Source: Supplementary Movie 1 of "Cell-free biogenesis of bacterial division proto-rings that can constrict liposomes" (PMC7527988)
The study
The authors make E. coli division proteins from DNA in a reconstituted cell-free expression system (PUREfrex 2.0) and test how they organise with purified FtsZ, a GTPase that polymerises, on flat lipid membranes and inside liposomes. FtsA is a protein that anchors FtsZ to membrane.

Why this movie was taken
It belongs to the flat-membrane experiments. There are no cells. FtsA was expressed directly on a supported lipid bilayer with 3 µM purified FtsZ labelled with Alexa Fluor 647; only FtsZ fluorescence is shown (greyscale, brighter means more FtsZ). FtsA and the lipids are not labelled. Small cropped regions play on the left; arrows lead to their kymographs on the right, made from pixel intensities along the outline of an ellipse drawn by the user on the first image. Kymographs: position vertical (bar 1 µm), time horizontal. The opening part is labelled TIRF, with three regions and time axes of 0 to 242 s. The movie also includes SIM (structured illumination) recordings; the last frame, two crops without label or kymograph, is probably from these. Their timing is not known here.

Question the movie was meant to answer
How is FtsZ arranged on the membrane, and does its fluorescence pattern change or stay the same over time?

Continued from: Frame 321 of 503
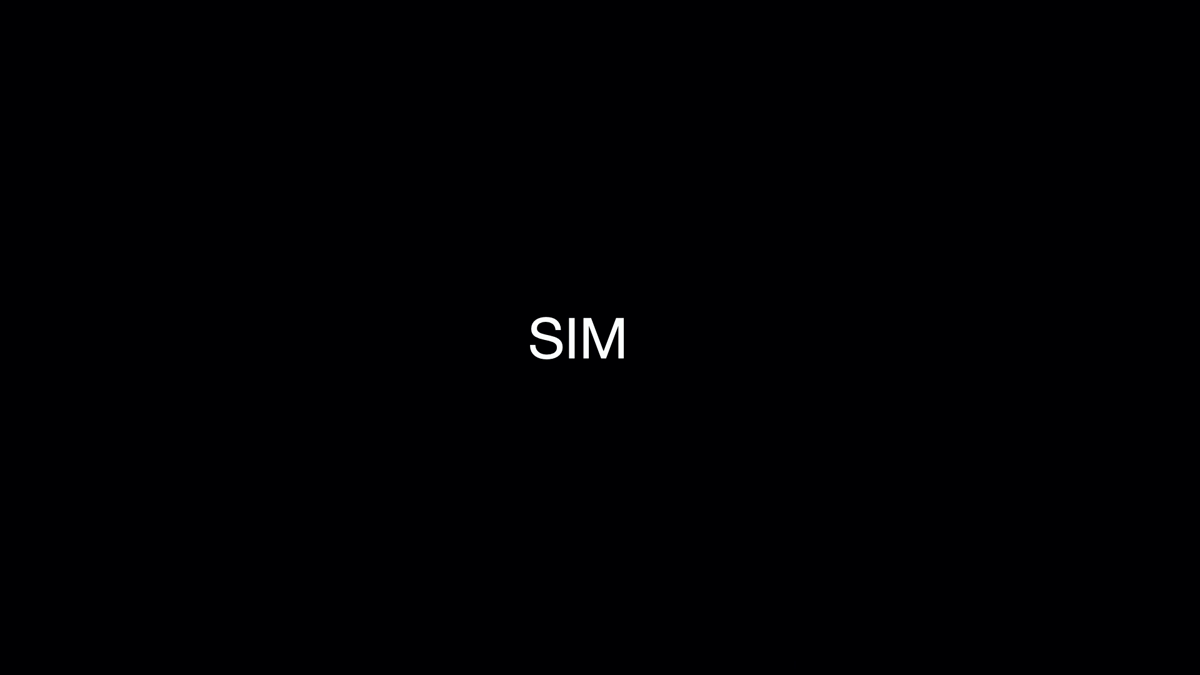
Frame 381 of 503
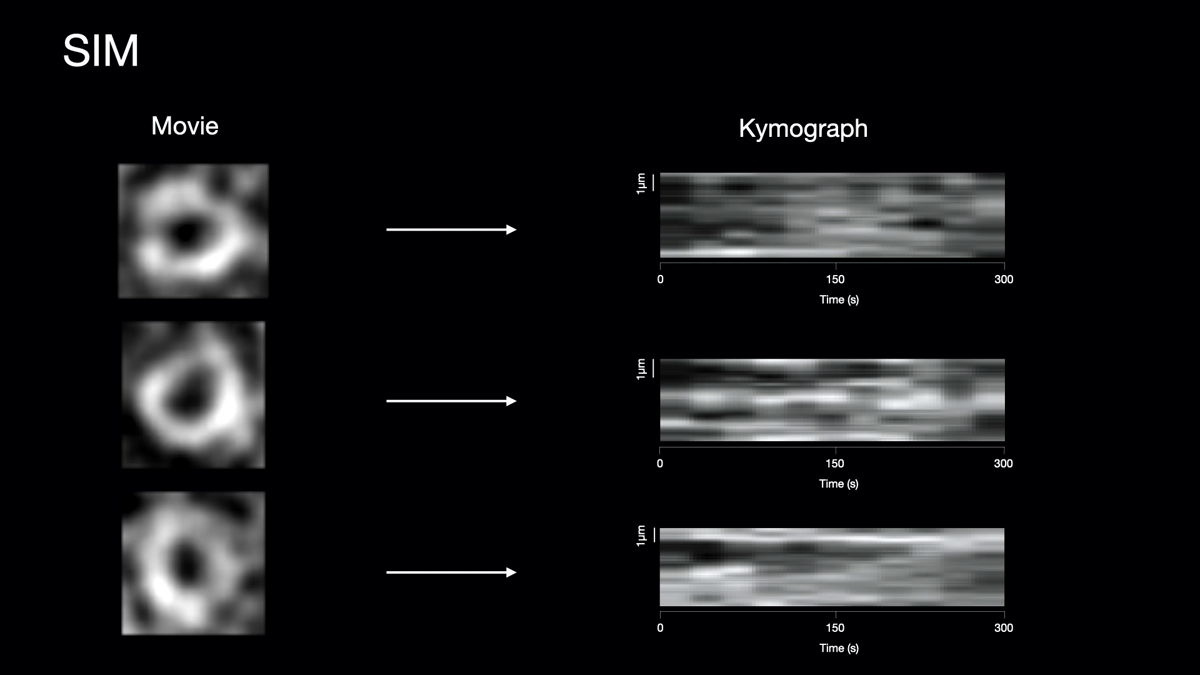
FtsZ is organised into closed rings about 1.5 µm across, judging from the kymograph scale, each with a dark centre and an uneven rim. This supports my reading of the TIRF rims as real curved assemblies rather than disordered clusters, although the authors chose these sites and SIM reconstruction can sharpen contrast. The rims are several hundred nanometres wide, far broader than one protofilament, so each probably holds many FtsA-anchored filaments that overlap or associate laterally.

The kymographs give three distinct traces over 300 s. In the bottom ring, one FtsZ-dense stretch keeps its place throughout; in the middle one, a dense stretch recurs at the same position. Other stretches brighten or fade in place, and none shows a sustained diagonal. That favours a mostly static scaffold with local remodelling over directional treadmilling. However, the trace steps suggest images roughly 30 s apart, so fast rotation could be missed between them, and subunit turnover remains untested.

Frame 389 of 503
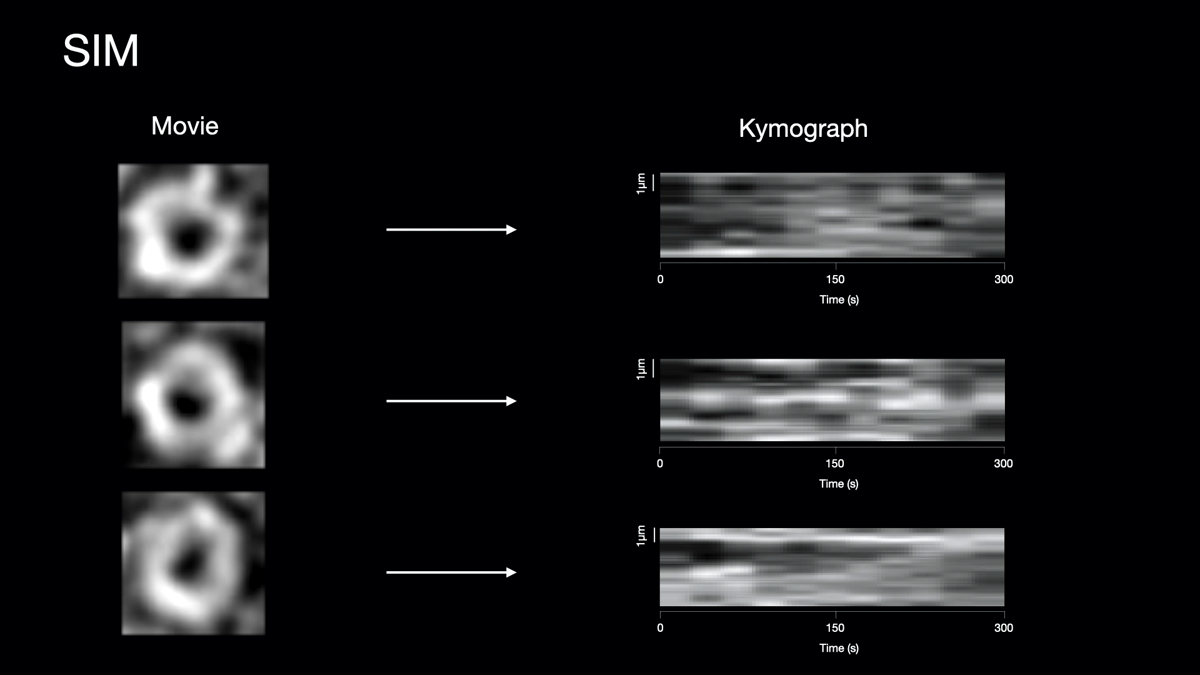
FtsZ redistributes around all three rings while each stays closed around a dark centre, so the loops outlast the density pattern within them. In the top ring, the densest stretch gives way to a neighbouring part of the rim that was already a smaller bright spot, and an FtsZ strand now joins the rim from outside. In the middle ring, the dense side fades as the opposite side, already fairly dense, becomes the brightest; a patch beside the weakened rim now looks partly separate, and an earlier outward spur is gone. The bottom ring keeps its dense side but gains a bright spot across from it.

Because the brightened sites already held FtsZ in the top and middle rings, local gain and loss explains this better than a segment travelling around. Filaments anchored by FtsA could be exchanging subunits, or joining and leaving the rim sideways. With images perhaps 30 s apart, however, a fast rotation between them could look the same, and SIM reconstruction may exaggerate intensity differences.

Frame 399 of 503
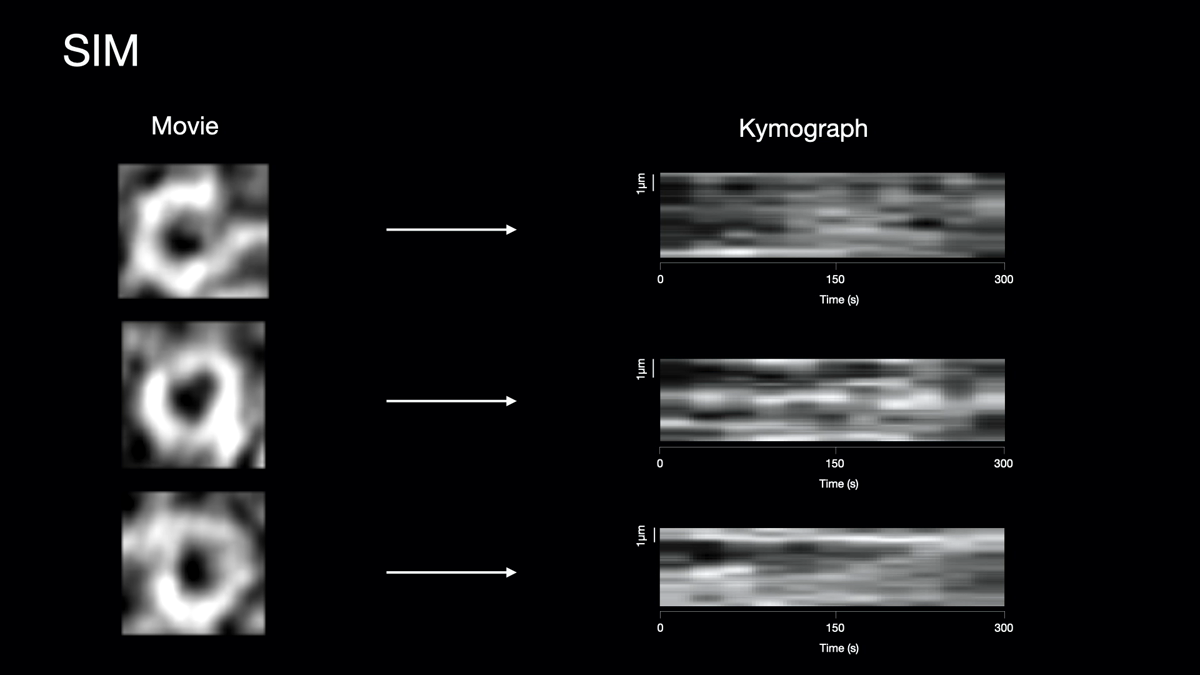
FtsZ remodels how each ring closes and what it connects to, while the dark centres stay roughly in place. The top ring is the clearest case: its rim weakens on one side, leaving a C-shaped band, and a broad FtsZ strand now leaves the rim just below the gap. My last note called these closed loops more lasting than their density pattern; closure can evidently be lost too, at least for a time.

In the middle ring, the patch that looked partly separate is now continuous with a dense flank, forming a tail, while the opposite flank stays dense. In the bottom ring, the bright spot I noted is gone, but the dense side persists and extends along the rim.

FtsA-anchored filaments are probably joining and leaving bundles sideways, or gaining and losing subunits locally, so rings act as nodes in a connected network. The persistent dense sides argue against whole-ring rotation, though sparse sampling still leaves fast treadmilling possible.

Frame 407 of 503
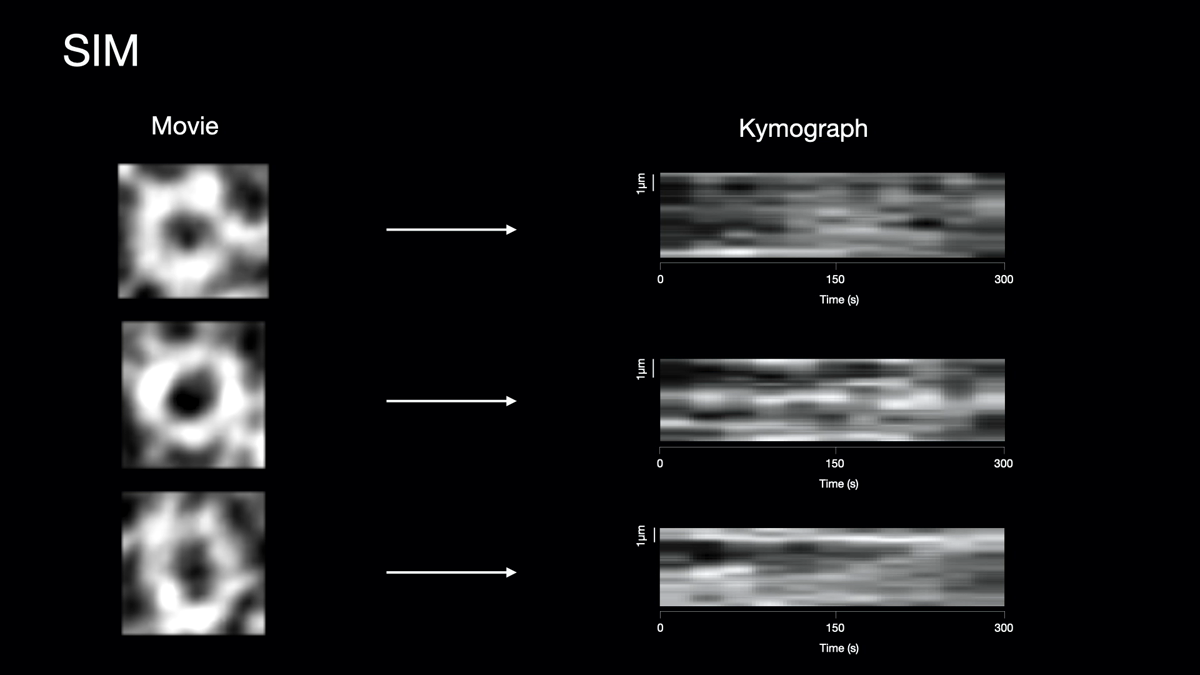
FtsZ closes the top ring again, so the loss of closure I noted was temporary. The gap in the rim has filled and the rim is thicker, around a smaller, less dark centre. The outside strand now meets the rim close to the former gap instead of below it. FtsA-anchored filaments from the strand may have shifted sideways and merged with the rim, although new assembly in the gap with loss beside it would look the same.

The middle ring loses its tail but keeps both flanks dense, with the flank opposite the lost tail broadening. The bottom ring goes the other way: its rim becomes thinner and patchier around a less distinct centre, and its long dense side shrinks to a bright spot on the same side. That weakens my use of this side as a lasting landmark.

These different outcomes favour local filament exchange over coordinated rotation. The intermediate steps are not seen, and SIM reconstruction noise could contribute, especially in the fragmented bottom rim.

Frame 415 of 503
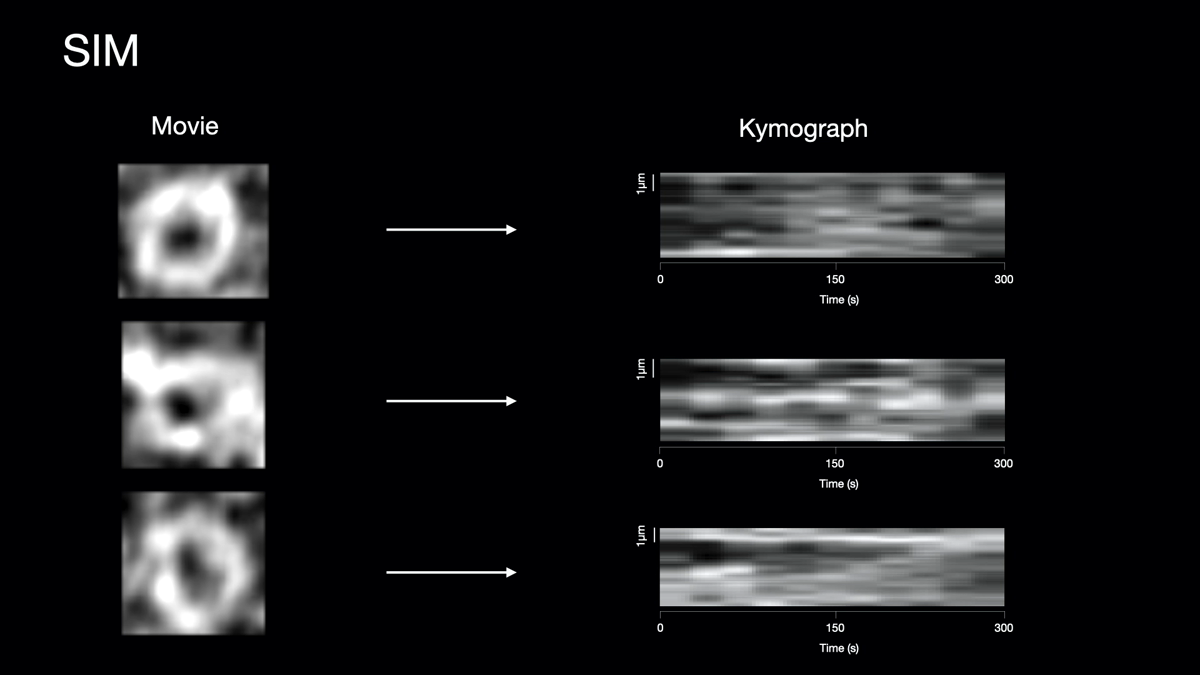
FtsZ separates the top ring from its surroundings while the rim stays closed. The outside strand has faded to a faint haze, and the rim is now a narrower, continuous band with several dense stretches. The rim does not thicken as the strand goes, so filaments leaving the membrane or dispersing along it explain this better than the strand merging into the ring.

The middle ring becomes more connected. One dense flank thins beside a smaller dark centre, while a broad FtsZ mass now joins the rim just above that flank. The opposite flank and the dense spot at the base persist, so the whole ring has not turned.

The bottom ring is continuous again around a clearer centre, and its dense side has lengthened in place. The patchy rim I described was therefore temporary, and I discounted that side as a landmark too quickly. FtsA-anchored filaments are probably being exchanged locally within lasting ring sites, although the sparse sampling still hides the intermediate steps.

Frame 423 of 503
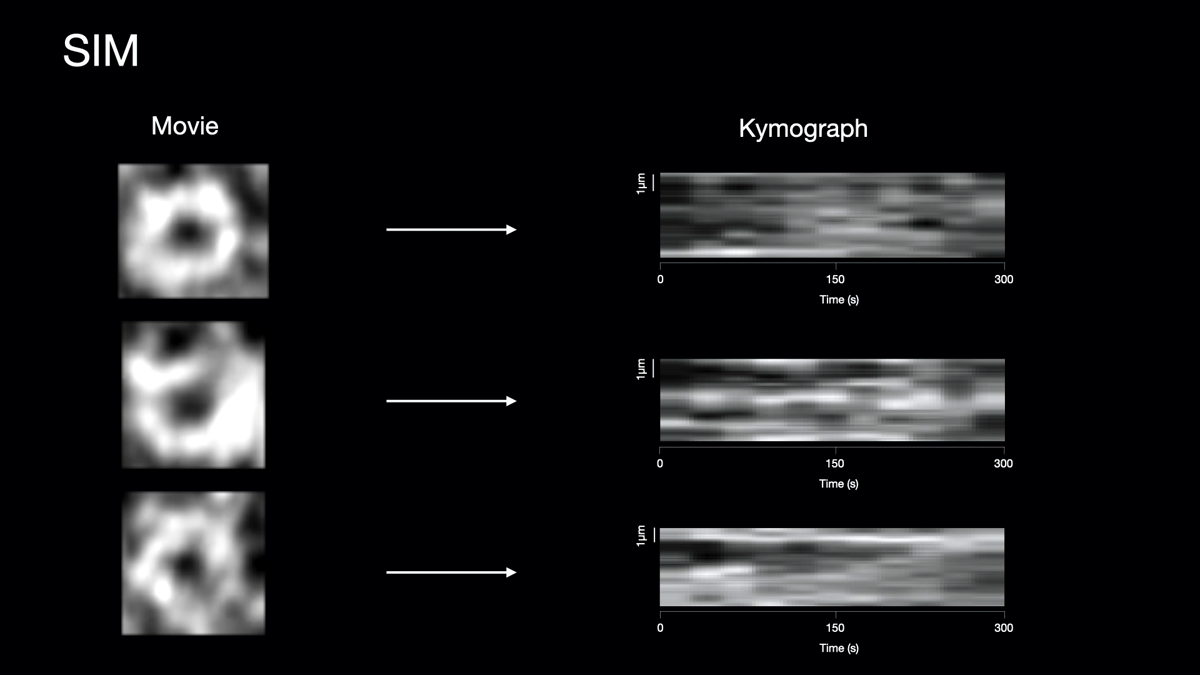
FtsZ gathers into thicker bands at two of the three ring sites, while all three dark centres stay roughly in place. The top rim broadens, most on its lower side, without a dense strand feeding it beforehand. Its earlier thickening therefore need not have come from a merging strand, as I suggested: FtsZ could also add from solution or from dispersed filaments already on the membrane.

In the middle ring, the flank that was already dense expands into a broad mass continuous with the base, absorbing the separate basal spot. The FtsZ mass at the opposite upper corner narrows to a short arm, and the rim between them weakens, leaving the ring partly open. Growth around an existing dense site favours local recruitment or lateral bundling over rotation.

The bottom ring becomes patchier around a smaller, rounder centre, but its dense spot persists on the same side, supporting its value as a landmark. Sparse sampling still leaves fast treadmilling possible.

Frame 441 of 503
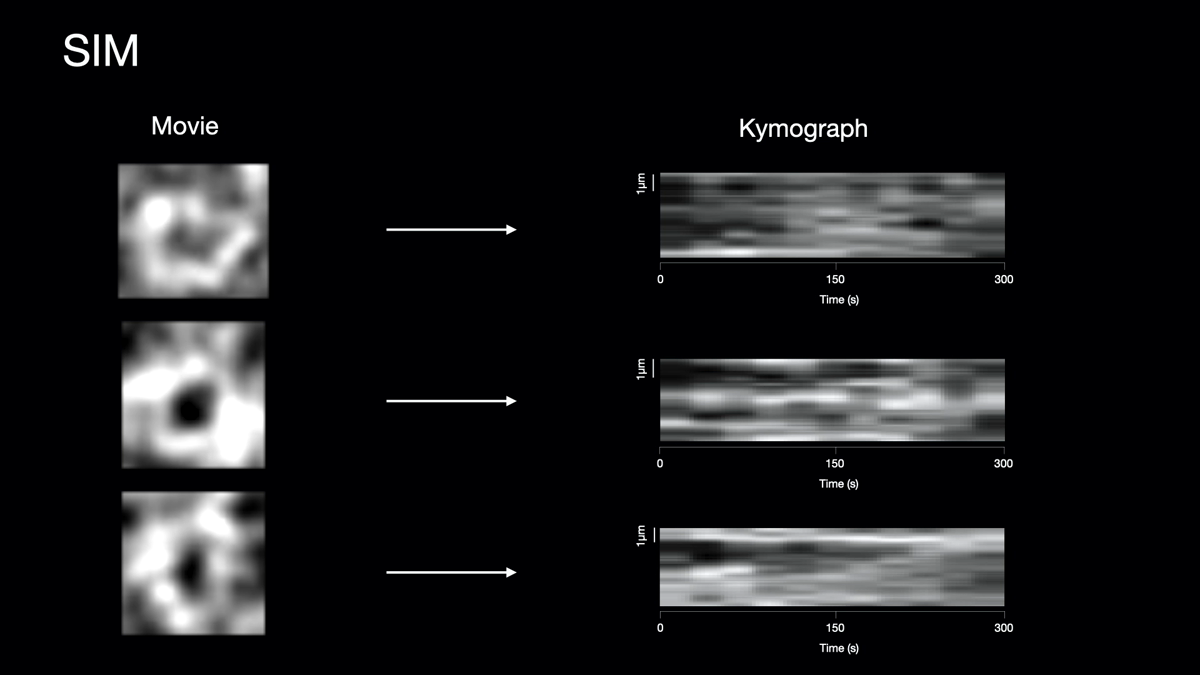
FtsZ loosens in the top ring while it closes the middle one, so the ring sites again behave differently. The top rim thins progressively, most of all on its upper right side, where only a faint link remains, and its centre fills with a dimmer haze. Dense FtsZ persists at the upper left, and the lower band straightens into a strand pointing outward. The broad lower rim I described was therefore temporary. Bundled filaments have probably spread apart or partly left the membrane, with some FtsZ moving or assembling inside the loop, though lower reconstruction contrast could also fill a dark centre.

In the middle ring, FtsZ bridges the weak stretch by midway, and the rim then surrounds a darker centre. The dense masses on either side stay in place, so the bridge looks like local joining or recruitment between anchored bundles rather than rotation. The bottom ring's centre lengthens as its flank thickens, while its landmark spot stays put. Net FtsZ redistribution remains local, with fast treadmilling between images still possible.

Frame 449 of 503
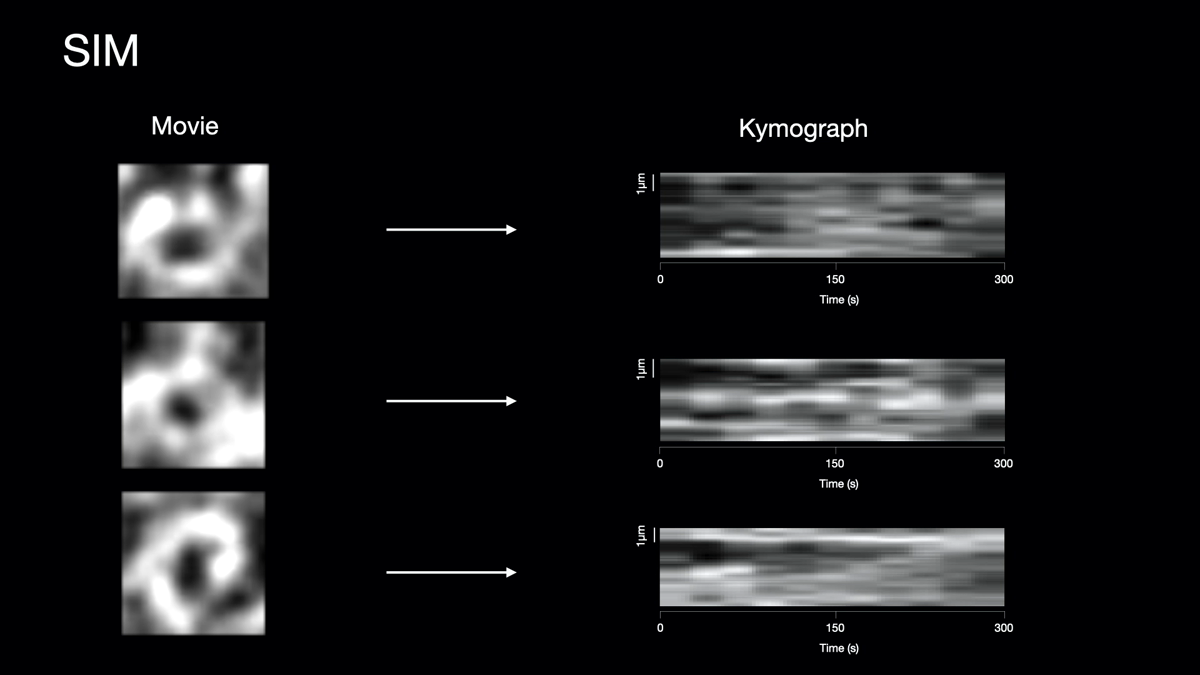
FtsZ tightens the top ring, so the loosening in my last note was reversible. The haze inside has cleared to a compact dark centre, and the strand that pointed outward has faded, although the rim stays thin on its upper right. The dense upper-left mass stays in place and broadens, which suggests FtsZ was added or gathered at an existing bundle instead of a segment circulating. Any FtsZ that entered the loop has left or rejoined the rim, though a return of reconstruction contrast would also darken the centre.

In the middle ring, FtsZ encroaches on the dark centre while both dense flanks persist. The basal band is reduced to a spot, and an FtsZ strand now runs outward from the top of the rim. The bottom ring changes most: its separate upper spot becomes part of a thick arc continuing down the far flank, while the lower-left density stays put. Between the end of that arc and the lower-left flank the rim opens, so FtsZ is gained along one stretch as it is lost from the next. FtsA-anchored filaments have probably joined laterally or recruited FtsZ between bundles. Sparse sampling still cannot exclude fast treadmilling.

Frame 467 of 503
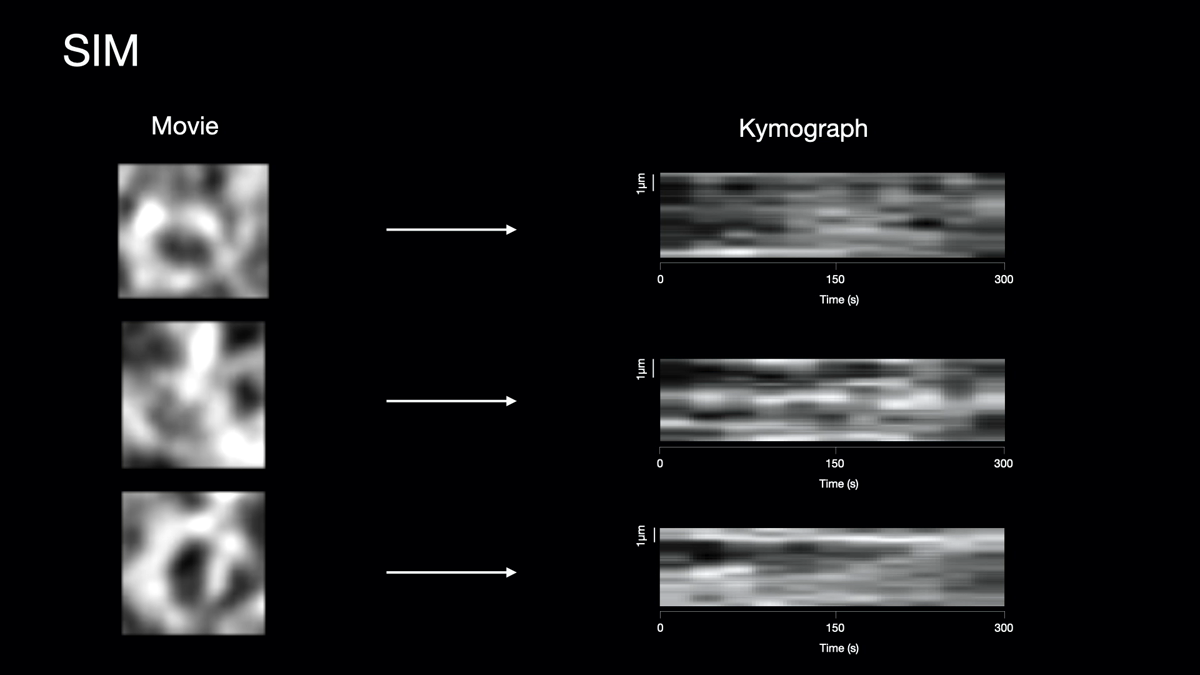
FtsZ breaks the ring pattern in the middle region while the other two sites keep their dark centres. There, the dark centre fills progressively with a dimmer haze and the left flank weakens. The outward strand becomes a dense band, now running from above the former rim down toward the persistent lower-right mass, with a new dark gap outside it. FtsA-anchored filaments have probably regrouped into a straighter bundle, though local gain and loss would look the same. My view of the dark centres as lasting landmarks no longer holds here, at least for now.

In the top ring, FtsZ briefly bridges the upper-left mass and the neighbouring spot, then separates again around a wider centre, with its lower right rim thin. The bottom rim, already open below, opens further, then partly narrows the gap as its dense arc thins and the left flank broadens; it is not convincingly closed at the end. No density shift is shared between the rings, favouring local remodelling, although sparse sampling could still hide fast treadmilling.

